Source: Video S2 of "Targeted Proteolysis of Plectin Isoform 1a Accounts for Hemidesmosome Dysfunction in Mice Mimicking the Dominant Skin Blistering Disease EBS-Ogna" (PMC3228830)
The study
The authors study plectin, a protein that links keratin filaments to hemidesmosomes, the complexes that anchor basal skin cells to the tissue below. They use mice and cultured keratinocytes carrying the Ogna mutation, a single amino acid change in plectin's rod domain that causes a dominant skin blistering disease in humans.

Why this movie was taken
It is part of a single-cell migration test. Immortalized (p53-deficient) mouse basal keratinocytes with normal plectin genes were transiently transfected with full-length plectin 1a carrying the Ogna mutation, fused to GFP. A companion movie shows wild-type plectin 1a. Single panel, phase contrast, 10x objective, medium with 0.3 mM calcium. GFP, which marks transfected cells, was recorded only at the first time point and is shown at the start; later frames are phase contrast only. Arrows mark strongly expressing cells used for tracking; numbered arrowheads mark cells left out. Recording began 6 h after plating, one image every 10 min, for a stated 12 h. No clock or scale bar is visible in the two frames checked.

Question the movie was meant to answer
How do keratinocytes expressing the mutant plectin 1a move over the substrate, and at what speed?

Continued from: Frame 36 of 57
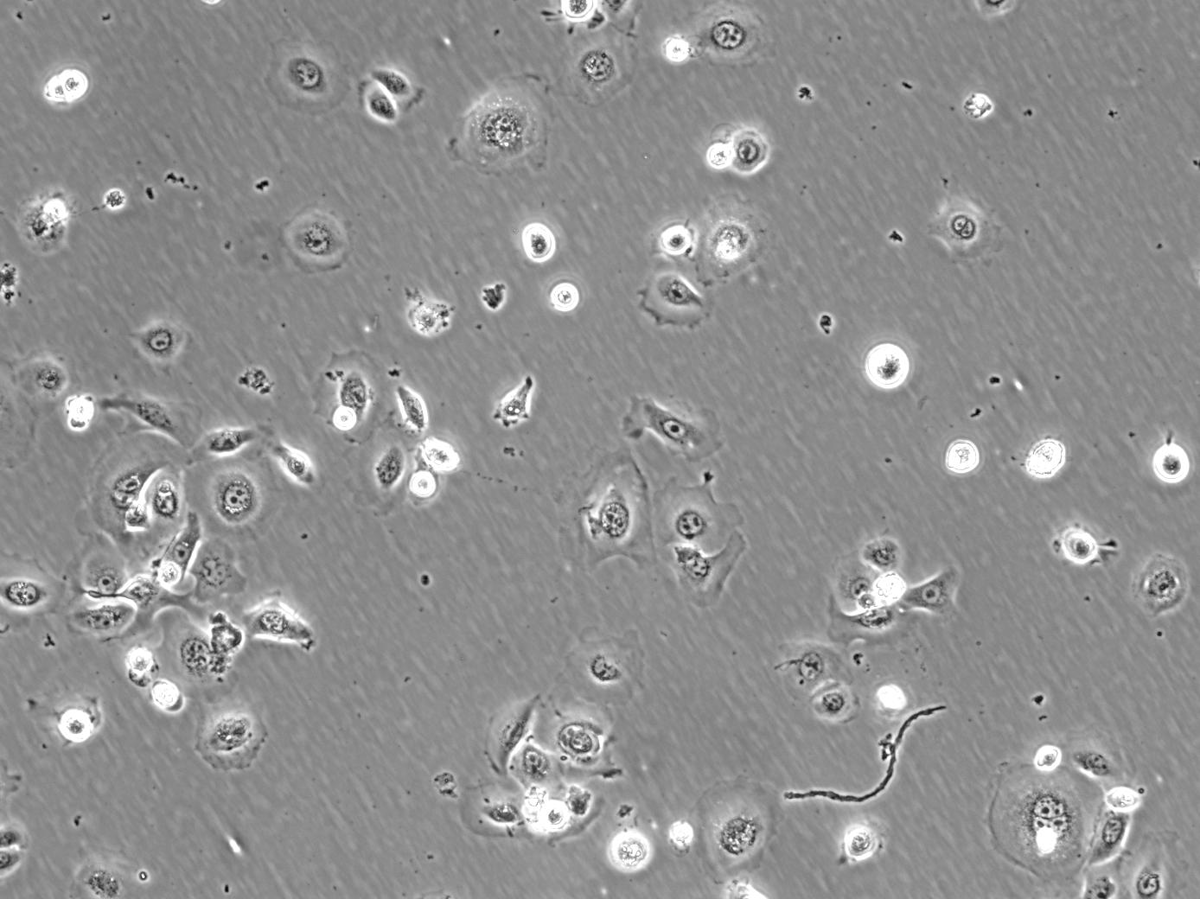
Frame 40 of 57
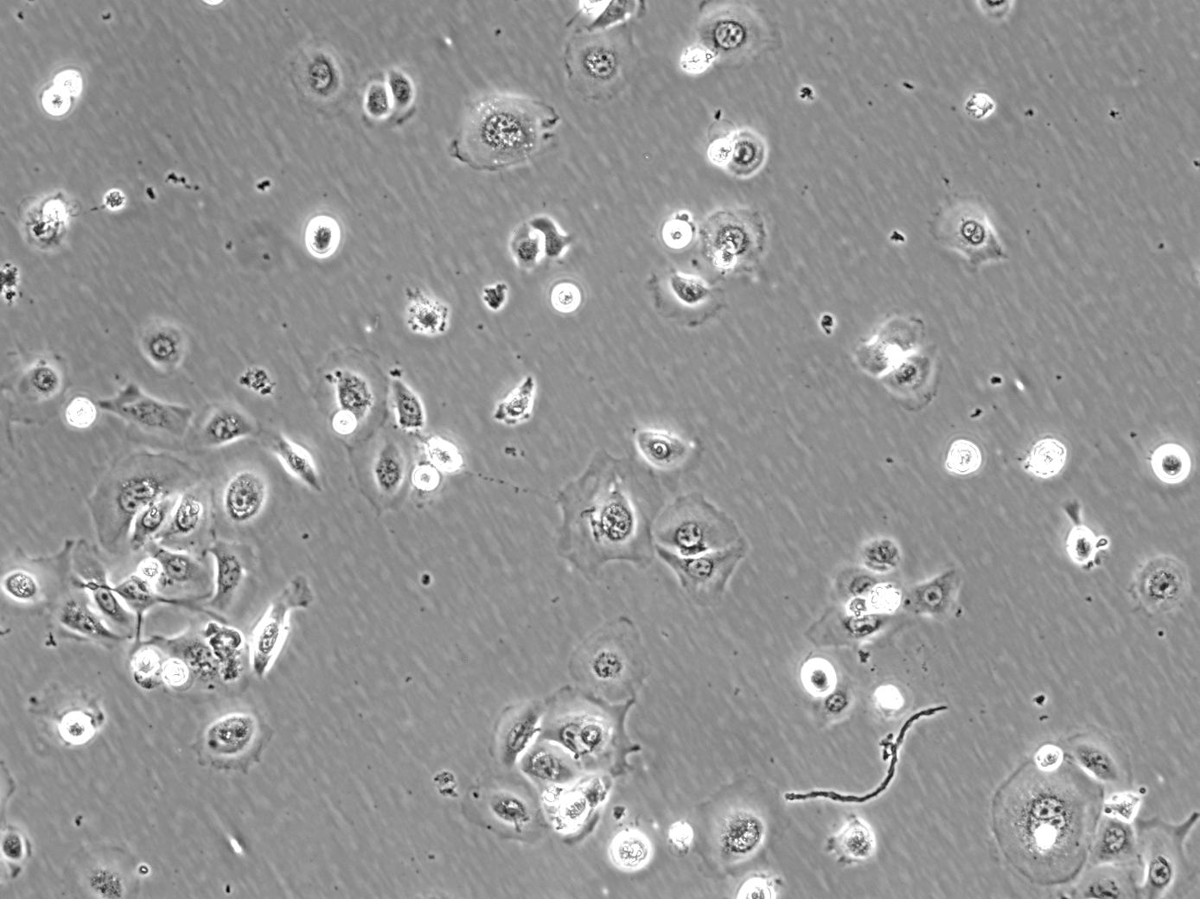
Two more rounded keratinocytes turn out to be mitotic. The large sphere at centre right splits within one 10-minute step, and over the next 30 minutes its daughters spread thin lamellae, so they quickly regain adhesion. A second sphere, left of the upper central trio and probably the flat cell that contracted earlier, shows a dark central bar consistent with a metaphase plate, divides 30 minutes later and is already flattening. Three spheres farther right stay undivided, so arrest, detachment or death remains plausible for them.

Two flat cells, one above the left-hand group and one below the right-hand cluster, now round up and may be entering mitosis. The older daughter pair keeps turning in place.

The free-edge cell of the left-hand group fans out, swings its front, contracts against its neighbour, then elongates again, with little nuclear displacement. Repolarization is faster than net travel, and mitotic rounding will further interrupt some tracks.

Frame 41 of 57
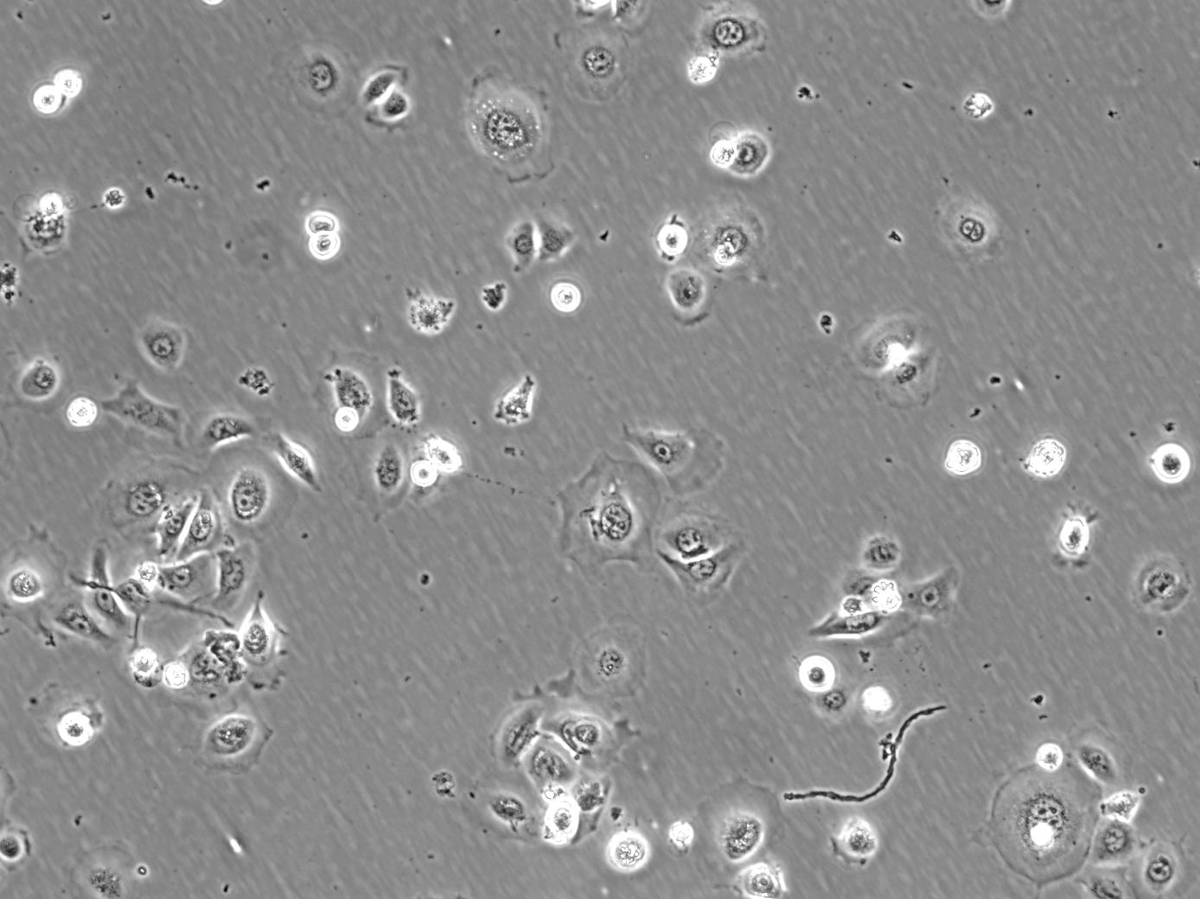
A third sphere is now confirmed as mitotic. The cell above the left-hand group, flagged earlier as possibly entering mitosis, splits within this 10-minute step into two equal, still-rounded daughters. The dark bar it showed before was therefore probably its metaphase plate, and the daughters separate along the axis across it. The sphere below the right-hand cluster has not divided yet. The daughters left of the upper central trio flatten further and begin to spread, so adhesion is returning there too.

The free-edge cell of the left-hand group reverses polarity: its leading lamella collapses to a thin tail while a ruffled new lamella opens at the other end, and the nucleus moves only slightly. The front was probably abandoned as Rac-driven protrusion switched ends. Elsewhere, the large granular cell and a tailed cell at upper right lose their pointed ends and spread evenly, and one cell above the central pair fans out a broad lamella. None of these gains much distance.

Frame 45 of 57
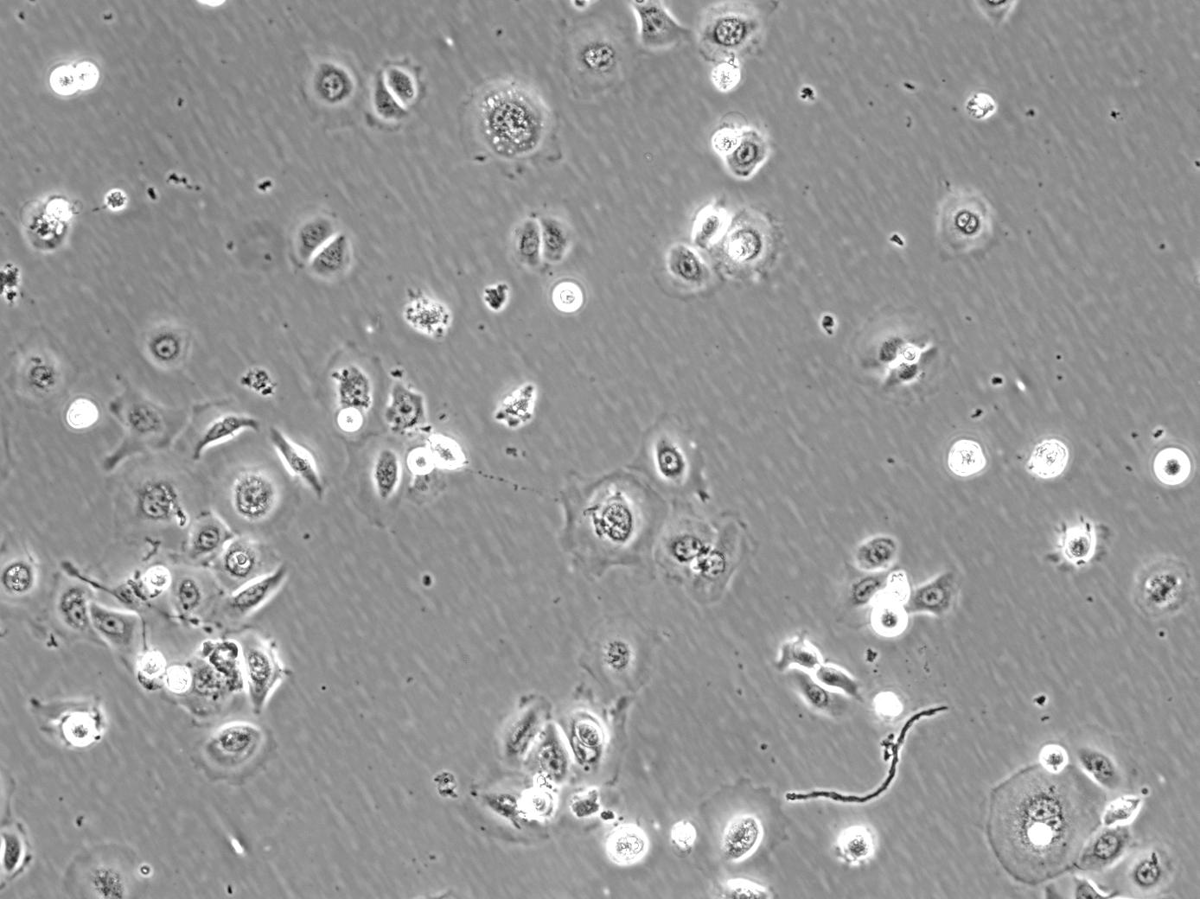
Division and re-adhesion dominate these 40 minutes, and new daughters regain their grip fast. The daughters above the left-hand group flatten within one 10-minute step, then form a straight shared border that slowly turns. Integrin contacts are probably re-forming while tension aligns the boundary. The sphere below the right-hand cluster also appears to have divided: after about 20 more minutes round, it is replaced by elongated cells beside its small neighbour. In the cluster above, a spindle shortens and becomes a sphere, possibly entering mitosis.

Early spreading is not stable, because the centre-right daughters draw their broad lamellae back toward their junction. In the left-hand group, a round cell instead spreads evenly while a crescent-shaped neighbour lengthens around its edge, suggesting that contact guides shape. A rounded member of the upper central trio elongates and moves against its larger neighbour.

The three spheres farther right still have not divided, further weakening ordinary mitosis as their explanation.

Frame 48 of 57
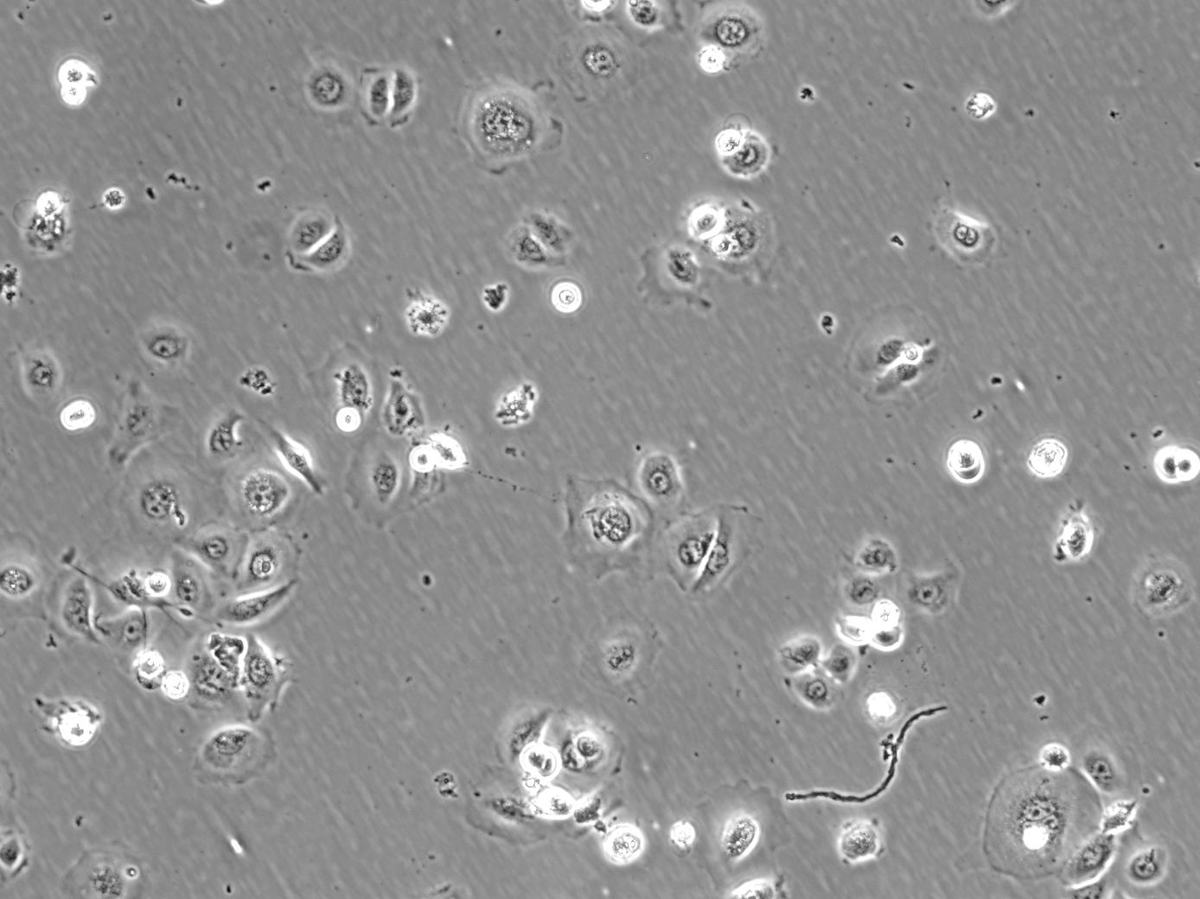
Delayed mitosis is now a better explanation for at least one long-lived sphere. The rightmost of the three far-right spheres elongates with two separated dark bars, probably anaphase chromosomes, then cleaves into two bright daughters. This corrects my doubt about ordinary mitosis for that cell; it had stayed round since the first phase image, about 5.5 hours, perhaps delayed at the spindle checkpoint. It also carried mutant plectin-GFP at the start, but one cell cannot link the two. The other two remain unresolved, though one now shows an internal line.

The rounded cell in the right-hand cluster also divides, within one 10-minute step, and one daughter already flattens, confirming mitosis there. In the lower cluster, a spread cell contracts into a sphere over 20 minutes, possibly entering mitosis.

Established neighbours rearrange without travelling far. Two joined cells in the central trio form a straight, phase-bright border, probably under tension, while the upper-left daughter pair turns further. One upper-central cell spreads away from its neighbours, but the isolated upper-right cell repeatedly gains and loses a front almost in place.

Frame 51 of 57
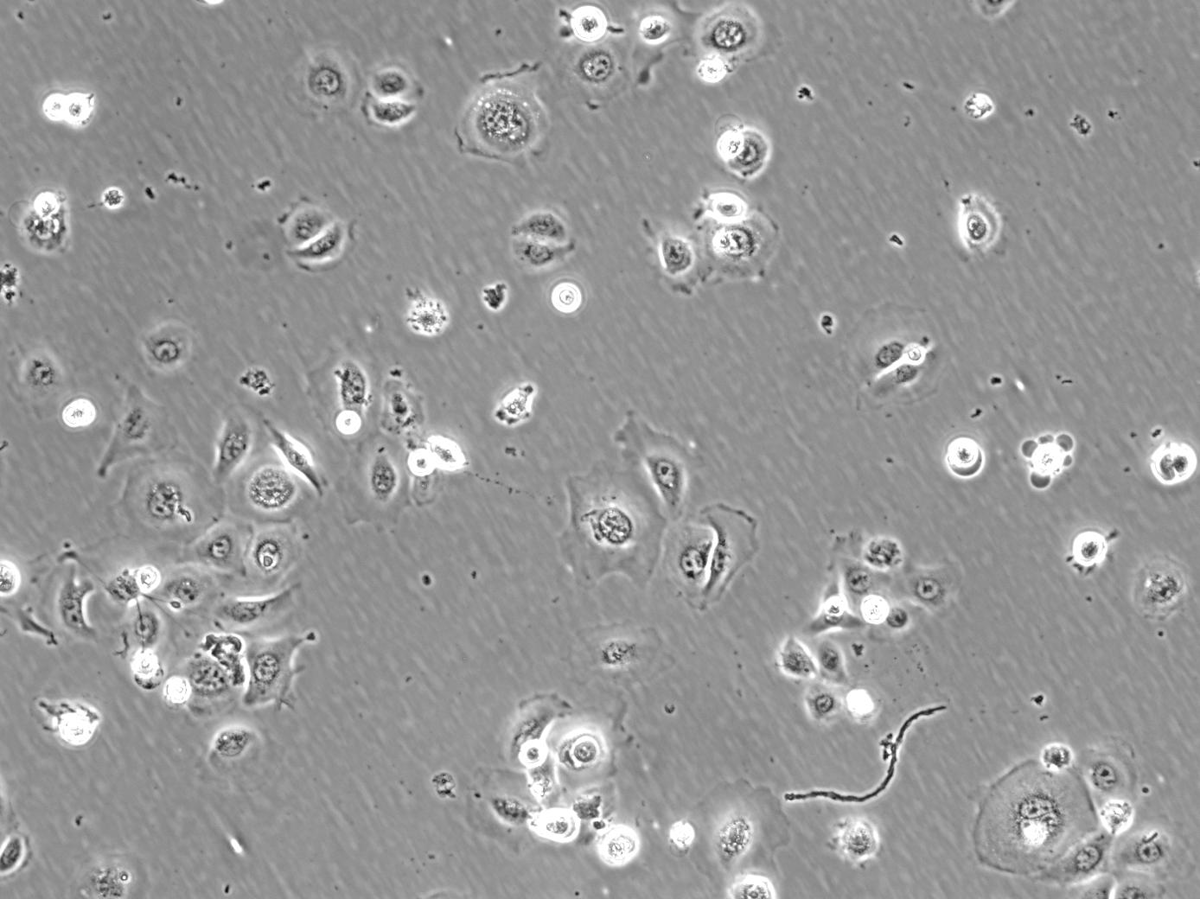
Among the long-lived far-right spheres, the middle one now probably begins to die. Small blebs appear on it and swell into large lobes within the last 20 minutes, as if cortical actin is detaching from the membrane. Apoptosis after prolonged mitotic arrest would fit, though mitotic-exit blebbing can look similar. Its right-hand neighbour's daughters stay round about 40 minutes after cleavage, unlike the fast-spreading pairs, while the left-hand sphere is unresolved.

Normal division continues. The right-hand cluster's daughters flatten and move apart, briefly joined by a thin strand, and the lower-cluster sphere splits, its separated dark bars giving way to two bodies. A cell at the top edge rounds up on retraction fibres. The spiky cell below the far-right spheres stretches and rounds again, as it has done all along.

In the central trio, the upper cell, the marked Ogna plectin expresser, turns crosswise, then spreads a lamella away from its neighbours and narrows toward them, again like contact inhibition. The upper-left daughter pair turns more than a quarter circle in place.

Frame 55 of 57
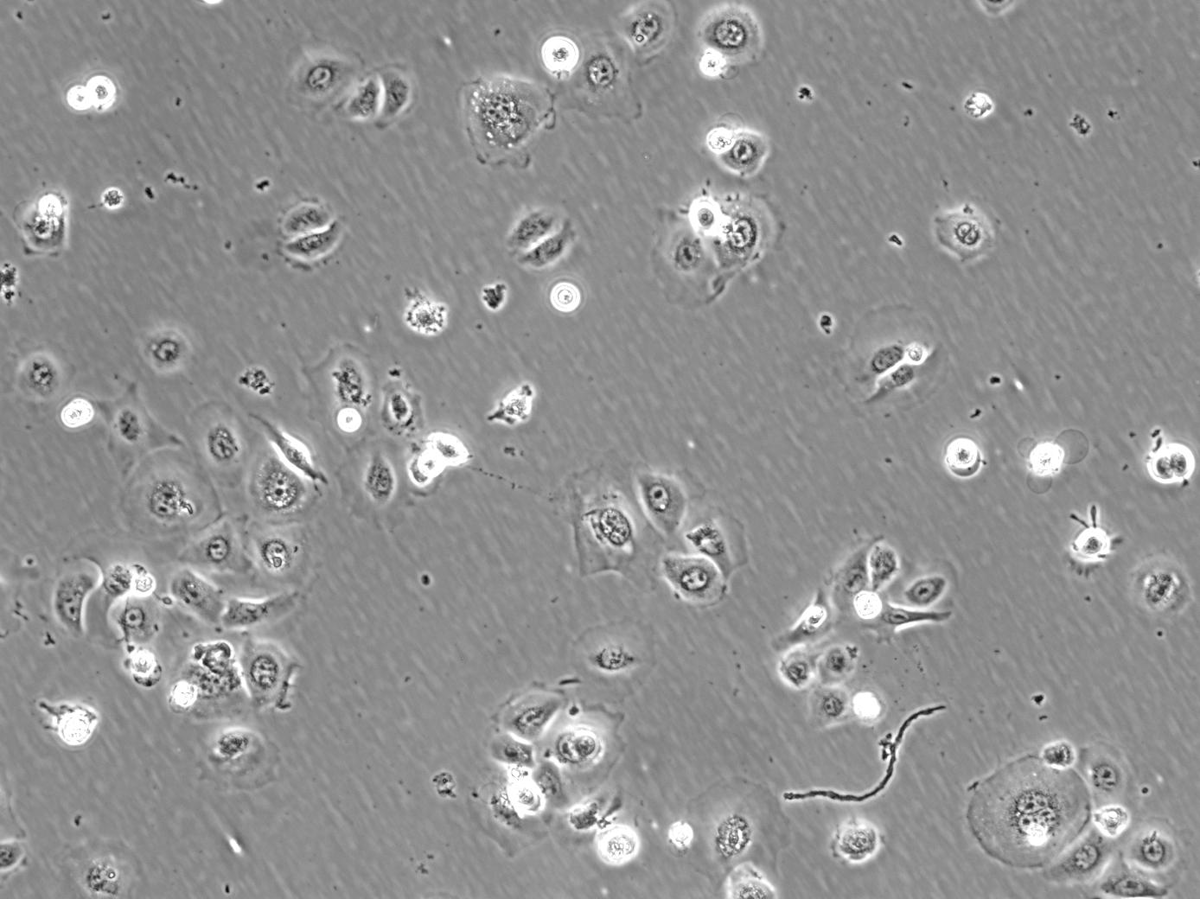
Two joined keratinocytes in the central trio exchange neighbours without travelling far. Their straight, phase-bright border tilts and shortens over 40 minutes as one cell slides below the other and a narrow gap opens, so the contact was probably under tension but weak. The cell above withdraws its long lamella and shifts back alongside its large neighbour. Daughter pairs also keep turning: the upper-left pair goes from stacked to side by side and draws close to an adjacent cell.

The blebbing far-right sphere probably is dying. Its lobes give way to a compact, bright body with large, transparent blisters, which favours cell death over mitotic-exit blebbing. The daughters beside it still have not spread. By contrast, the bright cell in the lower cluster gives way to two flattening cells, supporting the division suspected earlier.

The sphere near the top edge shifts about a body width in one step, probably recoiling as retraction fibres release, then stays round. The one below the far-right spheres partly elongates, rounds again and bears long spikes, making simple mitotic rounding less likely.

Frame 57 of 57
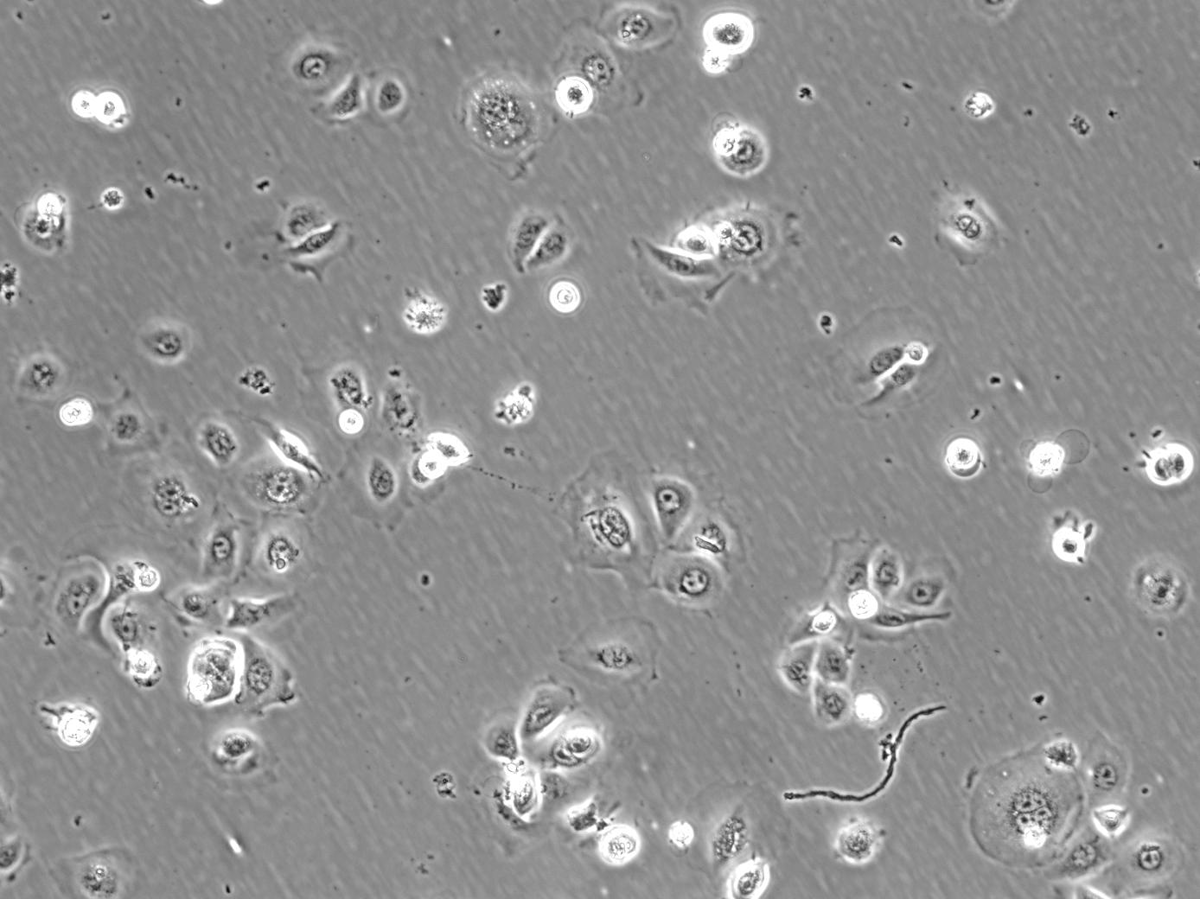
Contraction and re-spreading still outpace travel as the recording ends. The largest change is in the left-hand group, where the granular cell carrying refractile debris loses its spread margin within the last 10 minutes and becomes a compact body with a bright rim. It could be entering mitosis, detaching or beginning to die; the recording stops before its fate is clear. A flat cell at the top edge contracts into a sphere, possibly entering mitosis, while the isolated upper-right cell draws in its edge and spreads again with its nucleus barely displaced. In the upper central cluster, a rounded cell flattens while its lower neighbour stretches into a crescent around it.

The upper-left daughter pair finally separates: one sister stretches toward the adjacent cell and a gap opens, suggesting that their adhesion is weak. The sphere near the top edge moves another body width over two steps, so the single recoil I proposed is not enough; it is probably loosely attached and pulled or drifting.

The blistered sphere remains inert, consistent with death. The two marked Ogna plectin expressers end 1.4 and 1.7 of their own diameters from where they began, both beside neighbours, so this mutant-expressing pair has migrated, though slowly.

